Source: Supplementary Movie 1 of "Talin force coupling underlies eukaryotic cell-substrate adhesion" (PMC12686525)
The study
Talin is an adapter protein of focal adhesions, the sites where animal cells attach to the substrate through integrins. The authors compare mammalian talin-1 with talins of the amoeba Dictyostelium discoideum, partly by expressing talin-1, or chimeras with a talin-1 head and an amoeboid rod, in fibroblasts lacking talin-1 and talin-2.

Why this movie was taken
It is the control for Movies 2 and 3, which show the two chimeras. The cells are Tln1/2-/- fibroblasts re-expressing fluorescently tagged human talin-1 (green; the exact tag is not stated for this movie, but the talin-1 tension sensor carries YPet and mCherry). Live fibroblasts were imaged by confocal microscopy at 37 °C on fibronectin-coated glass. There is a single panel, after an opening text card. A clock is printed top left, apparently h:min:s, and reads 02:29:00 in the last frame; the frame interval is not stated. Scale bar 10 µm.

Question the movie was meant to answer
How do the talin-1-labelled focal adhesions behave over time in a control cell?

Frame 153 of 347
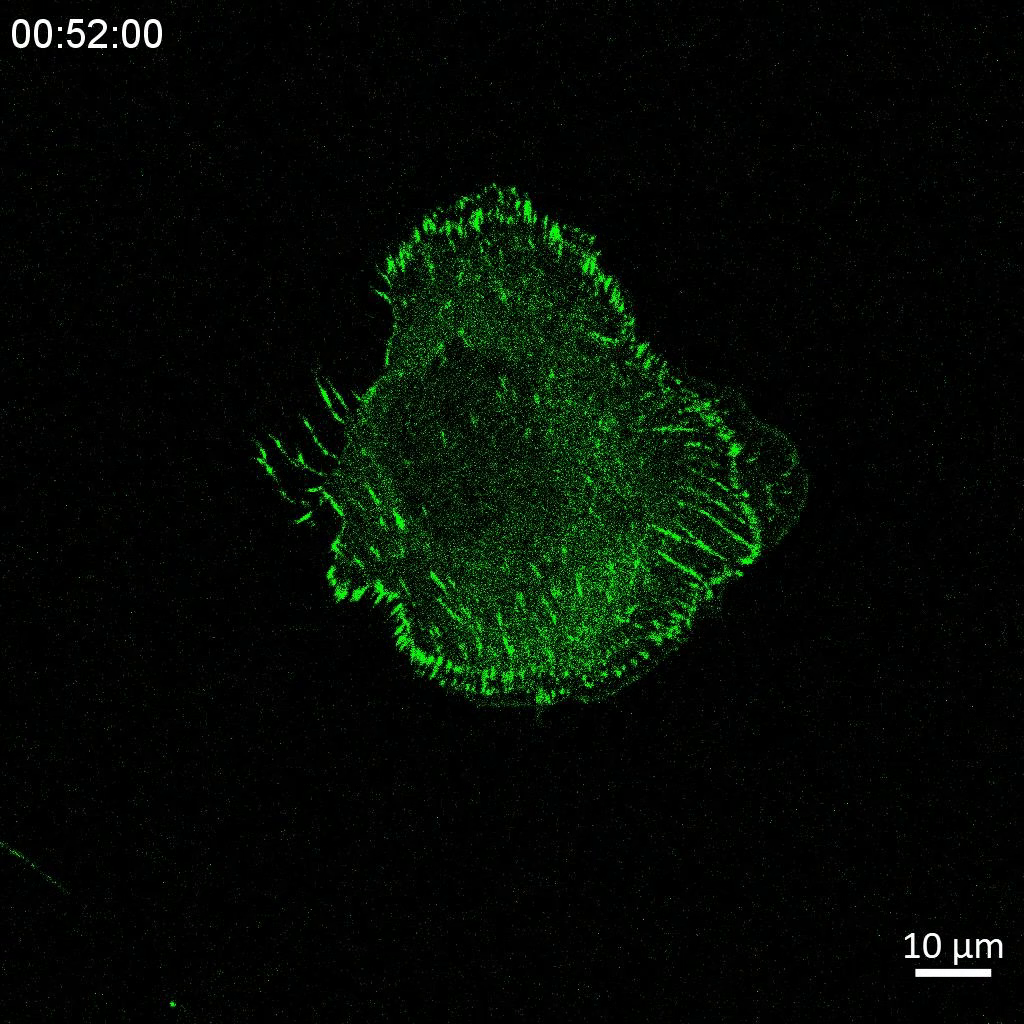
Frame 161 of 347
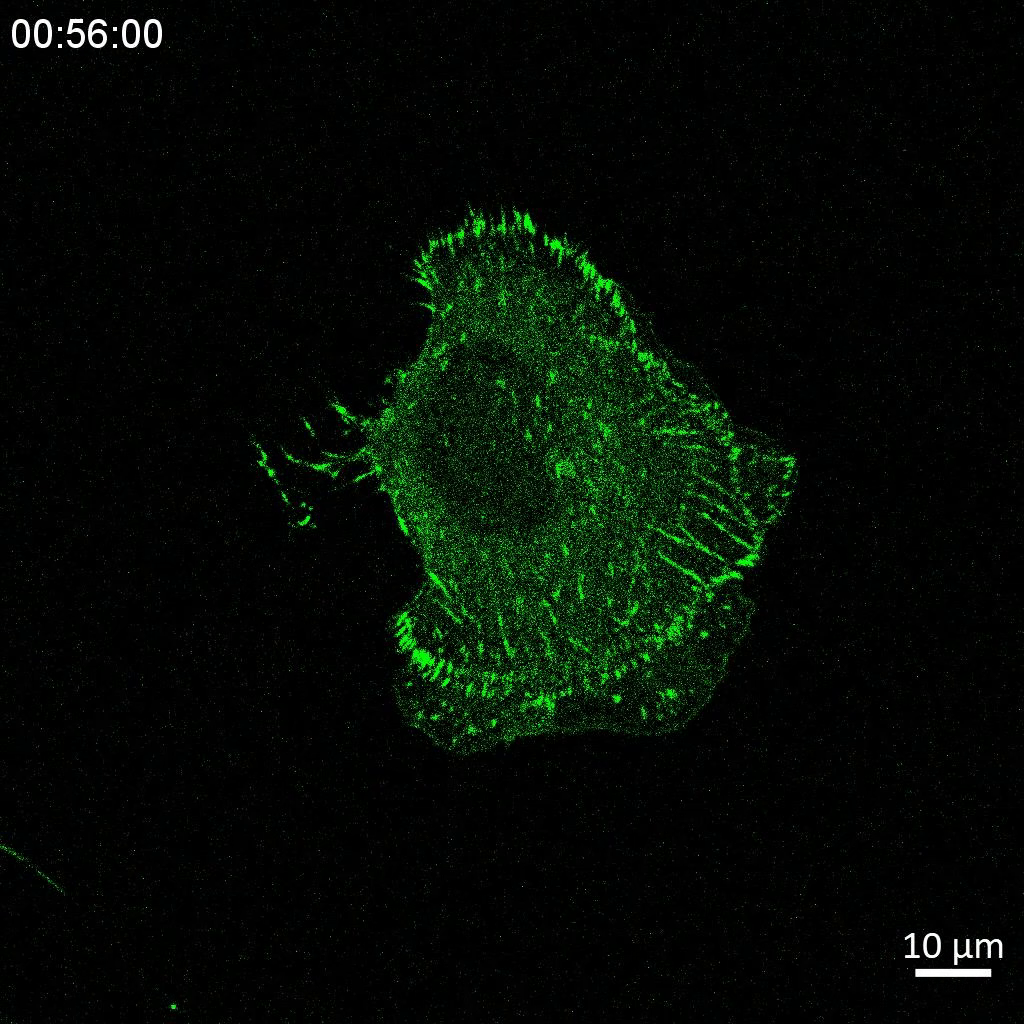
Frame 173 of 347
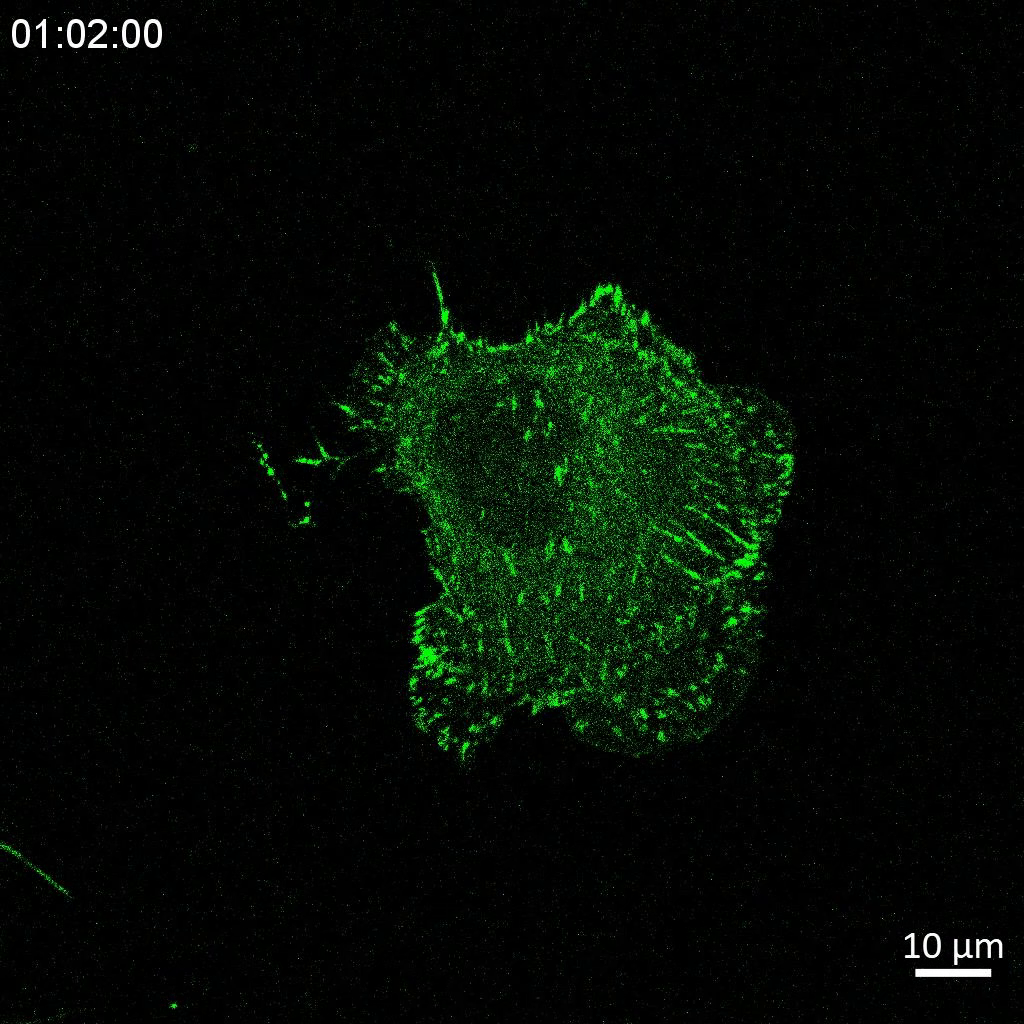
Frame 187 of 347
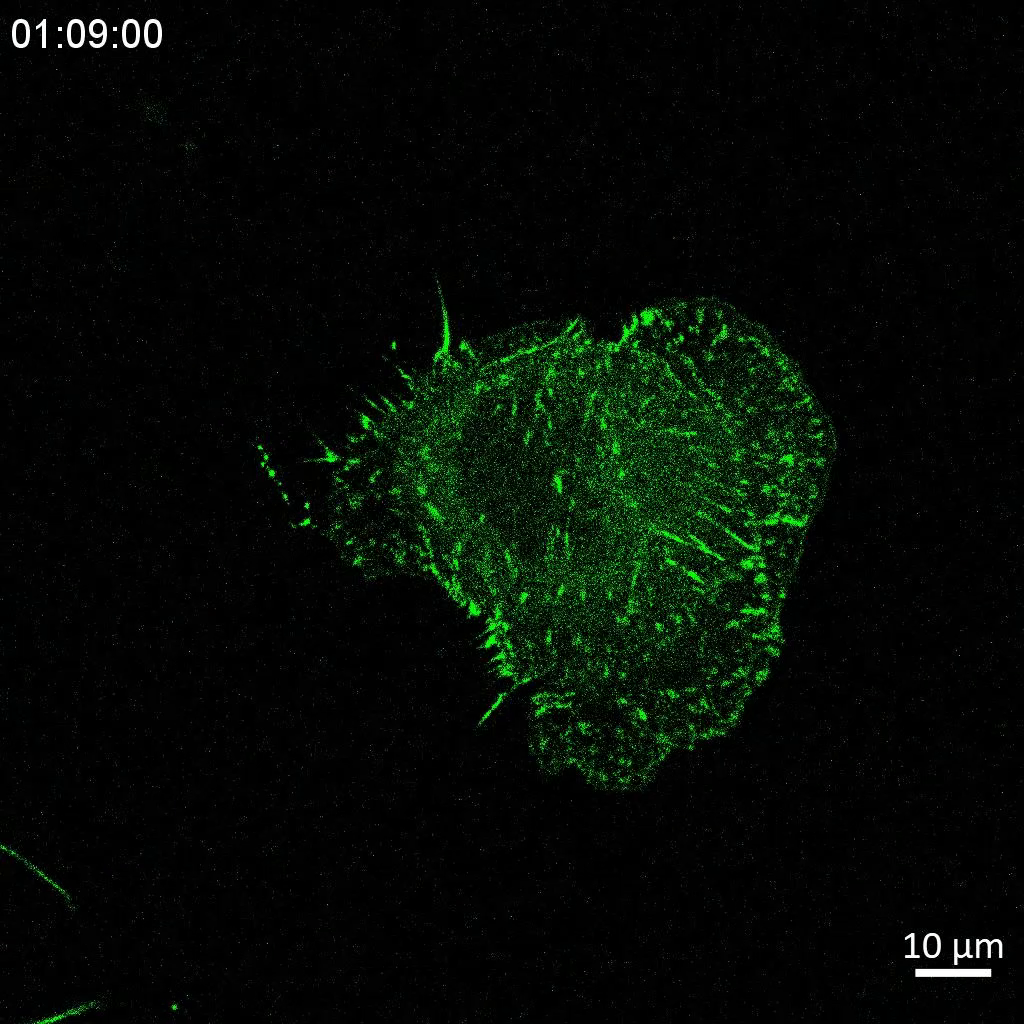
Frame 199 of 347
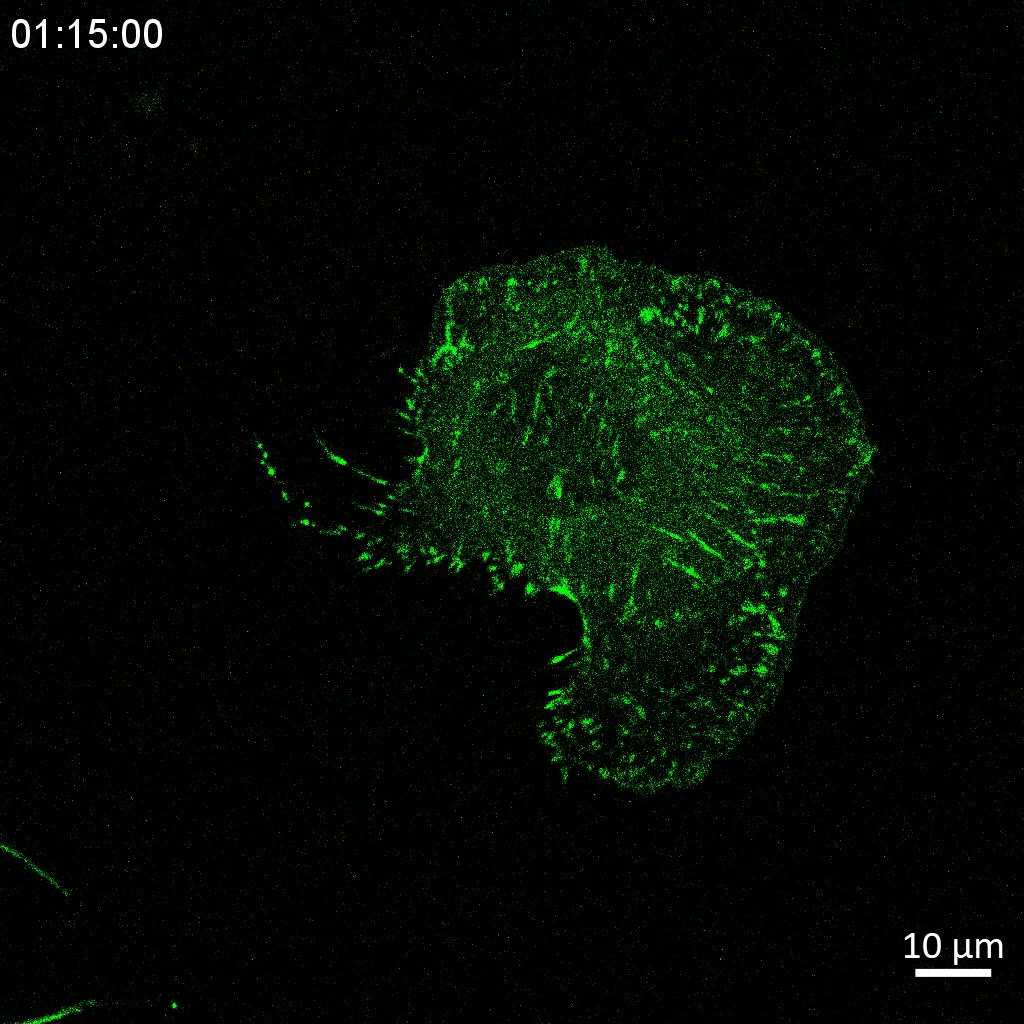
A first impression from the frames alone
The main protrusion seems to travel around the cell in one direction, with retraction following the same route. Seen: the main new membrane appears at the lower margin (about 52-56 min), the outer flank (62-66), the upper margin (69-75), the upper corner (by 86), the side flank (about 88-101), the lower margin again (about 101-118), then the lower-outer flank and its notch (about 2:00-2:29). Retractions take a similar route: upper lobe (58-62), lower side (65-72), lower lobe (82-101), outer flank (105-112). The notes call this unsettled polarity, but the order is consistently anticlockwise and takes roughly an hour per turn. Inference: an excitable Rac/actin or tension wave could be moving sideways, with spent or newly anchored margins refractory, so the cell turns over its adhesions without travelling. Known: lateral protrusion waves occur in other cell types. Exceptions: a small side lobe at 58-60 min and an upper lobe at about 104-109 min are out of order, and only about one and a half turns are visible.

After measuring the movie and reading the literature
Cell turns as its trailing edge sweeps sideways
In one fibroblast that stayed still for 45 minutes and then began to move, the pulling-in of the trailing edge swept smoothly around about half of the outline, while new protrusions appeared in separate bursts, which looks more like a cell making a tight turn than a wave running round a stationary cell.

What cannot be tested comes first: this is one control cell and about half a turn, with no Rac, Rho or force signal, and the two chimera cells barely move. Nothing here shows a cause.

The fibroblast is nearly still for 45 minutes, then lets go on its left, pushes out lobes below and to the right, and moves. The first reader saw protrusion run anticlockwise round a cell that does not travel, with retraction behind it, and proposed an excitable wave.

The order is real in retraction. From 63 to 112 min the retracting sector sweeps about 195° at a steady 3.8° per minute (r = 0.98), whatever the segmentation settings. Its directional index beats a direction-symmetrised null (p = 0.002), and the measure detects a synthetic wave (+0.96). The first retractions, before about 63 min, are not in order. Protrusion is patchy: 9 of 11 steps are anticlockwise (p = 0.03), but the steps are so large that direction is ambiguous, and the map-based test gives p = 0.03-0.18. The claimed one and a half turns are not there. Protrusion appeared to refill a retracted sector 16 min later, but this is not significant (p = 0.14).

The cell does travel. The outline's centre covers 50 µm and rounds a 7.6 µm-radius loop between 50 and 108 min. Retraction is opposite to the heading (176°) and protrusion near it (13°), and a rigid disc moved along this track with no edge wave gives the same diagonal bands. A tight turn is therefore the simplest reading, about 65%.

Two results limit it. Outline heading is calculated from the same edge movements, so I tracked the nucleus independently: it confirms movement and the first part of the turn, but covers only 89° and does not make the return leg. And directional shape change remains when translation is removed. The later half of the sweep is thus partly reshaping of the outline, and a relay of rear detachment or an edge wave is not excluded.

The paper calls the recording mesenchymal migration. Fig. 2b appears to show this cell at 0, 30 and 60 min, ending before the sweep, and Supplementary Fig. 3c marks only a small kymograph region. I found no mention of turning or order. The nearest paper I opened models keratocytes circling with a radius of cell size or less through uneven rear contraction (PMC5705165); travelling protrusion waves at high adhesion are also known (PMC3086868). What is left as new is a single, partial example in a talin-1 fibroblast.

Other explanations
1. Self-propagating excitable Rac/actin or tension wave with refractory margins: about 13%. For: residual directionality without translation and a nucleus that does not follow the second half. Against: protrusion, which such a wave should order, is weak and patchy; about half a turn only; no reporter.
2. Mechanical relay of rear detachment from sector to sector, reshaping the outline without full turning: about 18% as the main cause; it could also be the mechanism of the turn. For: retraction is the smooth component (r = 0.98), and the tail sweep outlasts nuclear turning. Against: no force data; first retractions out of order.
3. Chance order of lobes: about 3% for retraction; considerably more likely for protrusion alone (p 0.03-0.18).
4. Artefact: about 1%. Stranded adhesion spots at left stay in place, slope stable across settings, duplicates removed.

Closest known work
Nearest: PMC5705165 (opened, passages), model of turning cells: a contractile cell breaks symmetry and circles with a radius comparable to or less than cell size, driven by asymmetric rear contraction. Same: onset from a symmetric state, small loop, uneven rear retraction. Differs: model aimed at keratocytes, sustained rotation; here a partial turn in one talin-1 fibroblast whose nucleus follows only the first part. Left as new: only this example, with a smooth tail sweep and patchy protrusion.
PMC3086868 (opened, passages): keratocytes on high adhesion show travelling protrusion waves, period 100-400 s. Differs: leading edge, minutes, repeated.
PMC7380942 (opened, passages): Rho GTPase waves from front to rear. Differs: sensors, not around the perimeter.
PMC5436877 (opened, passages): persistent, random or oscillating lamellipodia in melanoma cells. Differs: opposed lobes, not circling.
PMC11658709 (not opened, abstract opening only): rotating and oscillating Rac1 domains in Dictyostelium.
PMC3305346 (not opened, abstract opening only): curvature waves in Dictyostelium.
A 2012 study of fibroblasts reorienting by pivoting, recalled only, was not available and is not evidence here.

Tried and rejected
Fixed versus moving centre, dt 2/3/5 min, thresholds and openings: retraction stable, protrusion not. First nucleus tracker failed; replaced by a constrained one checked on images. Earlier idea that protrusion refills a retracted sector after about 15 min: not significant. First map call returned nothing and was rerun (10, 11). Chimeras too immobile to test order. Tests that cannot be run: repeat in more control cells, Rac/Rho or traction readout. Ten searches found no exact match; limited search.

